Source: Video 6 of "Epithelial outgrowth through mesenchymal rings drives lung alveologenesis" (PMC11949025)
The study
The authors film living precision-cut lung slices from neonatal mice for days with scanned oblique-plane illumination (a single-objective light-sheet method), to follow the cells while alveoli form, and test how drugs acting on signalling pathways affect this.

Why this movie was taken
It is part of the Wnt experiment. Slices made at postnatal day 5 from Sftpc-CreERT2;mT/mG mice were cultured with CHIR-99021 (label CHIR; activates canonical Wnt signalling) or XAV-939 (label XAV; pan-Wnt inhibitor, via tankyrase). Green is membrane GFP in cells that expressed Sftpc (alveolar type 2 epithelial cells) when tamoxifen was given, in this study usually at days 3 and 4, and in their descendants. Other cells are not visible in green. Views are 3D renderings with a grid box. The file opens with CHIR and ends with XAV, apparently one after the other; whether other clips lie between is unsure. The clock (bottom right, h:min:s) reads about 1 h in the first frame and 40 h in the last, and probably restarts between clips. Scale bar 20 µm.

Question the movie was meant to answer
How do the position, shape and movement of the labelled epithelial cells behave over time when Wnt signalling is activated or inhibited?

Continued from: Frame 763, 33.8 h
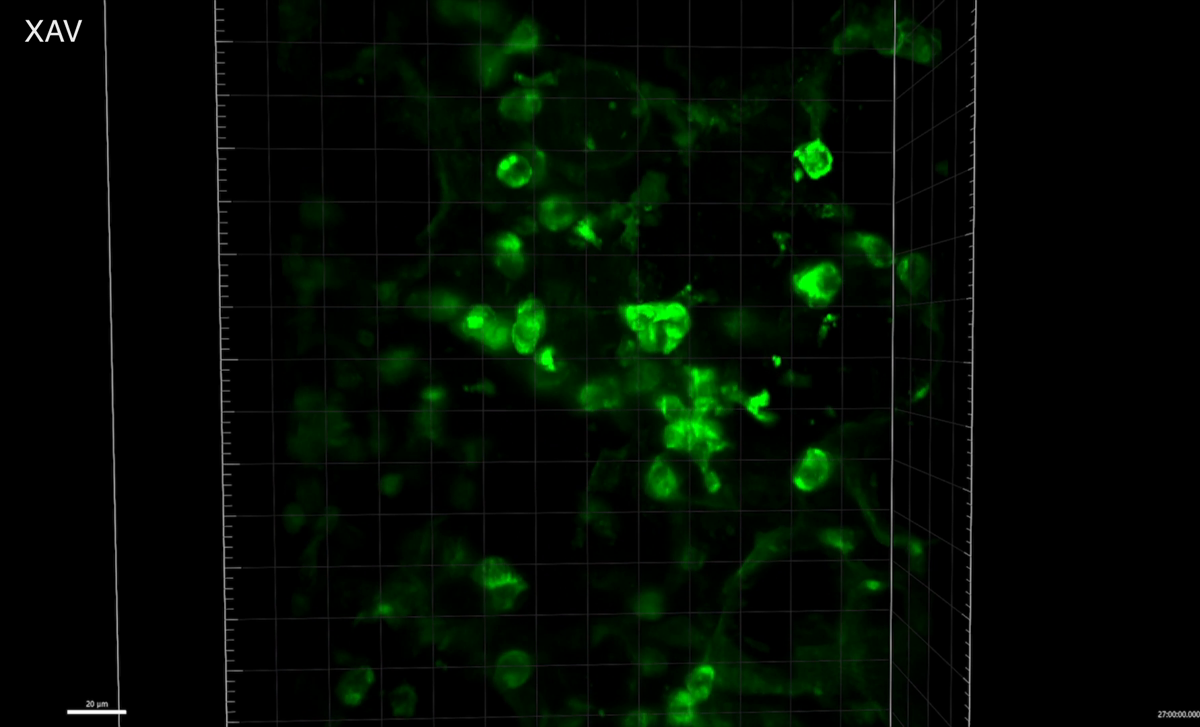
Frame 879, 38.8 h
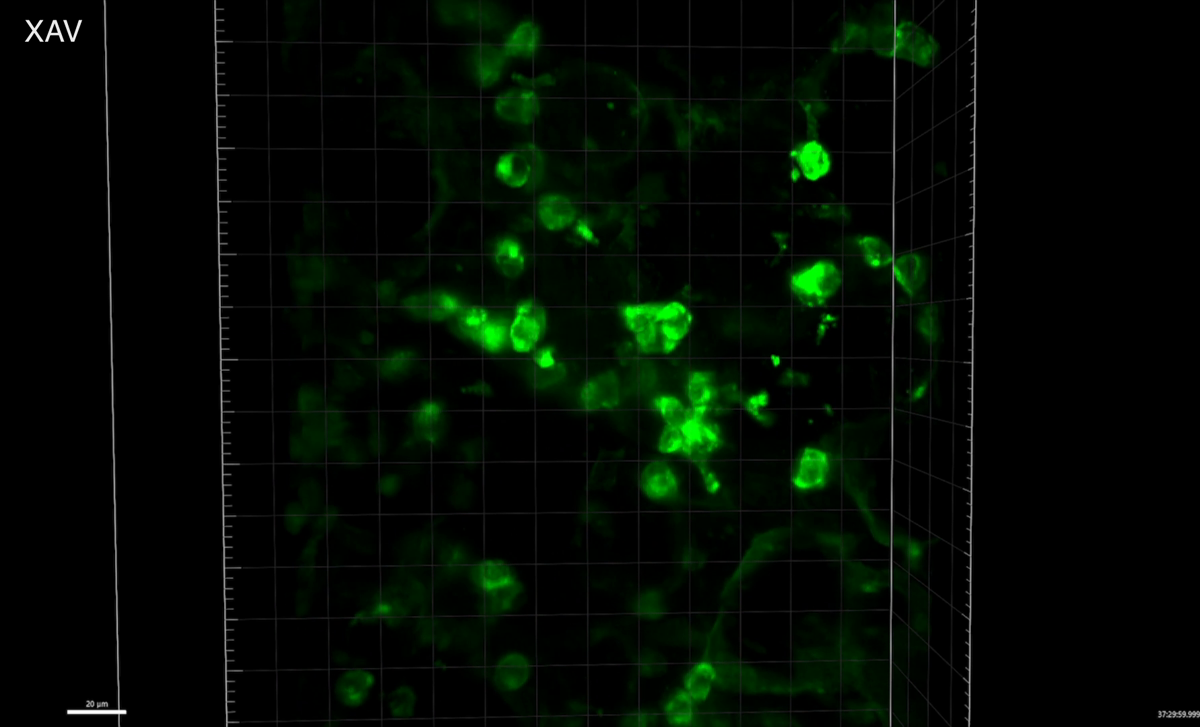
Under XAV, the epithelium holds its arrangement for another 10.5 h by the clock (27.0 to 37.5 h): AT2-like cells keep their neighbours and shift by only about 1 µm, with no sustained migration. The oval cell left of the lobed cluster keeps a rounded lower outline with a paler upper part behind it, and no cleavage forms. Cleavage normally follows anaphase within an hour or so, so two overlapping cells explain this shape better than a division under way.

Slow change is confined to cell surfaces. Beyond the clusters, an oval cell gradually becomes squarer. Beneath the cluster below the lobed one, a teardrop-shaped cell loses its pointed tip and rounds up. That cluster also separates again into distinct, rounder lobes, though it had already shown such lobes before 20 h and then looked more merged, so depth drift can account for them. The slow rounding and squaring, with neighbours staying put, could reflect cortical tension or altered contacts, but rotation could also contribute.

The veil patch by the upper airspace fades gradually to a faint trace while nearby ring cells stay in place, which fits slow drift better than AT1-like cell loss. The curved lining persists without clear extension, so increased flattening under Wnt inhibition remains undemonstrated.

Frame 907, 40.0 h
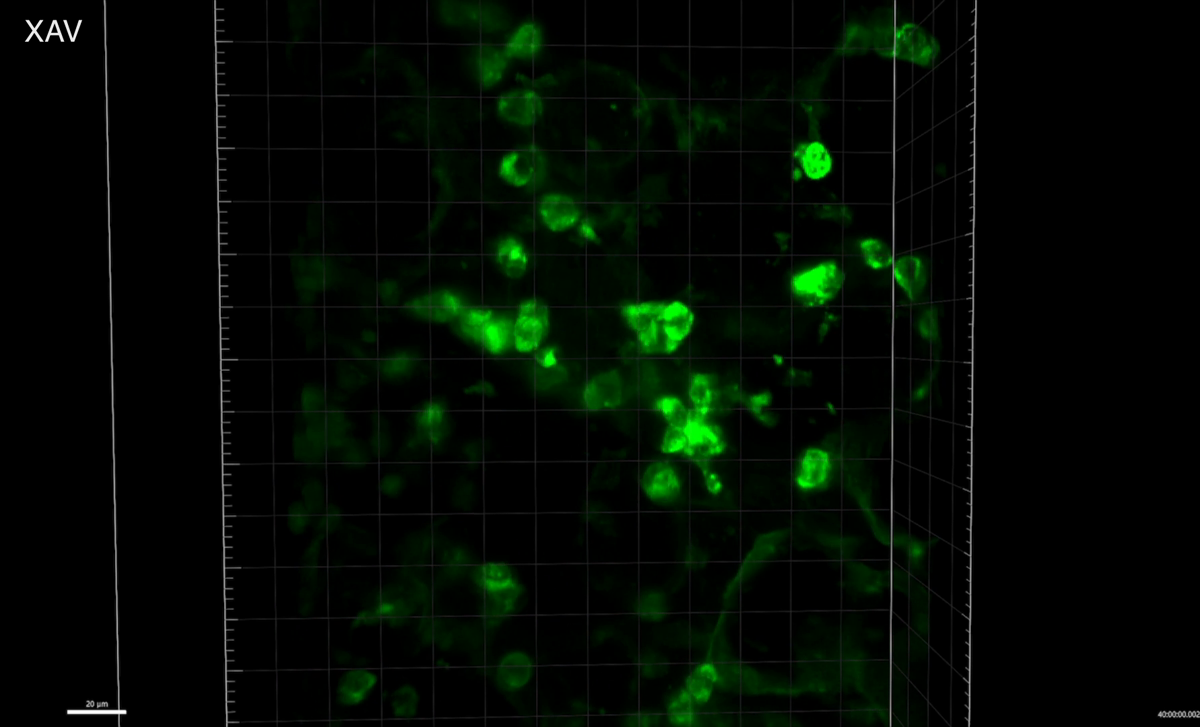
Under XAV, the epithelium stays nearly still over these last 2.5 h by the clock (37.5 to 40.0 h). AT2-like cells keep their neighbours and drift together by about 1 µm, and none clearly divides, migrates or flattens.

The clearest change comes in the final 20 minutes or so, when the small irregular fragments dim together, including the small bodies touching the bright cell near the upper far wall. That cell stays a spotted oval of about 13 µm throughout, so this again suggests a depth shift, not clearance of debris or recovery of a damaged cell. In the elongated cell left of the lobed cluster, the paler upper outline still shows behind the rounded lower one, as expected of an overlapping neighbour. The curved, probably AT1-like lining persists without extending.

At both endpoints, then, compact cells remain beside thin sheets, and neither drug produced obvious migration or flattening. Subtler Wnt effects on speed or shape may exist, but would need many tracked cells and untreated slices.

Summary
At about postnatal day 5, the developing lung pairs compact AT2 cells, which make surfactant and renew the epithelium, with thin AT1 cells for gas exchange. In both slices, the Sftpc lineage already included compact cells and thin, probably AT1-like sheets when recording began.

Under CHIR (clock 1 to 42.3 h), AT2-like cells, single or in small clusters, mostly kept their neighbours around an opening about 35 µm wide. One isolated cell gained a bright membrane patch at about 12.5 h and kept it to the end without shrinking or breaking up. A touching pair alternated between an arc and two bodies, and other cells left and re-entered view with it, probably largely through depth shifts.

Under XAV (clock 0 to 40 h), compact cells likewise held their places. A lobed cluster gained a lacy extension from 4–5 h and lost it by about 13 h, while a lower cluster showed distinct lobes, merged and showed them again. A sudden change at 26.7 h reversed within 20 minutes and was not biological. Sheets appeared and faded as the sampled depth drifted, so flattening or loss was not established in either slice.

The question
The movie answers this partly. Position and movement are clearest: compact cells remain recognisable within several micrometres and show no sustained migration, under CHIR (frames 1.0, 9.9 and 18.9 h; clock 1, 22.4 and 42.3 h) and under XAV (25.6 and 40.0 h; clock 9.7 and 40 h). In sampled 8 h windows, with shared drift removed, the median cell moved 1 µm or less in the plane of view in either slice, and none of those followed moved more than about 4 µm. In untreated slices imaged elsewhere, most epithelial cells also moved less than 2 µm in 8 h; a faster minority moving 6 µm or more made up 6% at day 3 and 1.9% at day 7 [PMC6414680]. The few dozen cells followed here could easily miss it. Shape is less certain. Cells round, lengthen or become lobed, but depth shifts and rotation can mimic this, and sheets cannot be followed reliably. No consistent CHIR–XAV difference is visible. With one slice per drug shown and no untreated control, the movie cannot show how Wnt affects these behaviours. Small differences in speed or shape need three-dimensional tracking across several slices.

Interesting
1. In the isolated CHIR cell, a bright membrane patch forms at the pole facing away from other cells, persists for about 30 h and comes to lie near the cell's centre, while the cell keeps its size. This could be gathered apical membrane or internalised membrane, perhaps linked to surfactant secretion, or slow injury. The patch's persistence is fairly certain; its cause is not, and rotation could explain its shift. Imaging LysoTracker, a surfactant-release dye and a caspase reporter together would separate these.

2. Below the lower XAV cluster, a teardrop-shaped cell loses its tip and rounds up, and an oval cell nearby becomes squarer, over about ten hours while neighbours stay put. Altered cell contacts or tension are possible; confidence is low to moderate because depth could contribute. E-cadherin and myosin reporters with full-depth segmentation would test it.

3. No clear division appears in roughly 40 h of either slice, although Wnt activation favours AT2 proliferation in other studies and about 9% of epithelial cells were Ki67-positive in untreated day 3 and day 7 slices [PMC6414680]. Divisions may be rarer here or hidden by crowding and depth. I am confident only that none is evident. EdU labelling and a nuclear reporter, with CHIR, XAV and vehicle, would settle it.

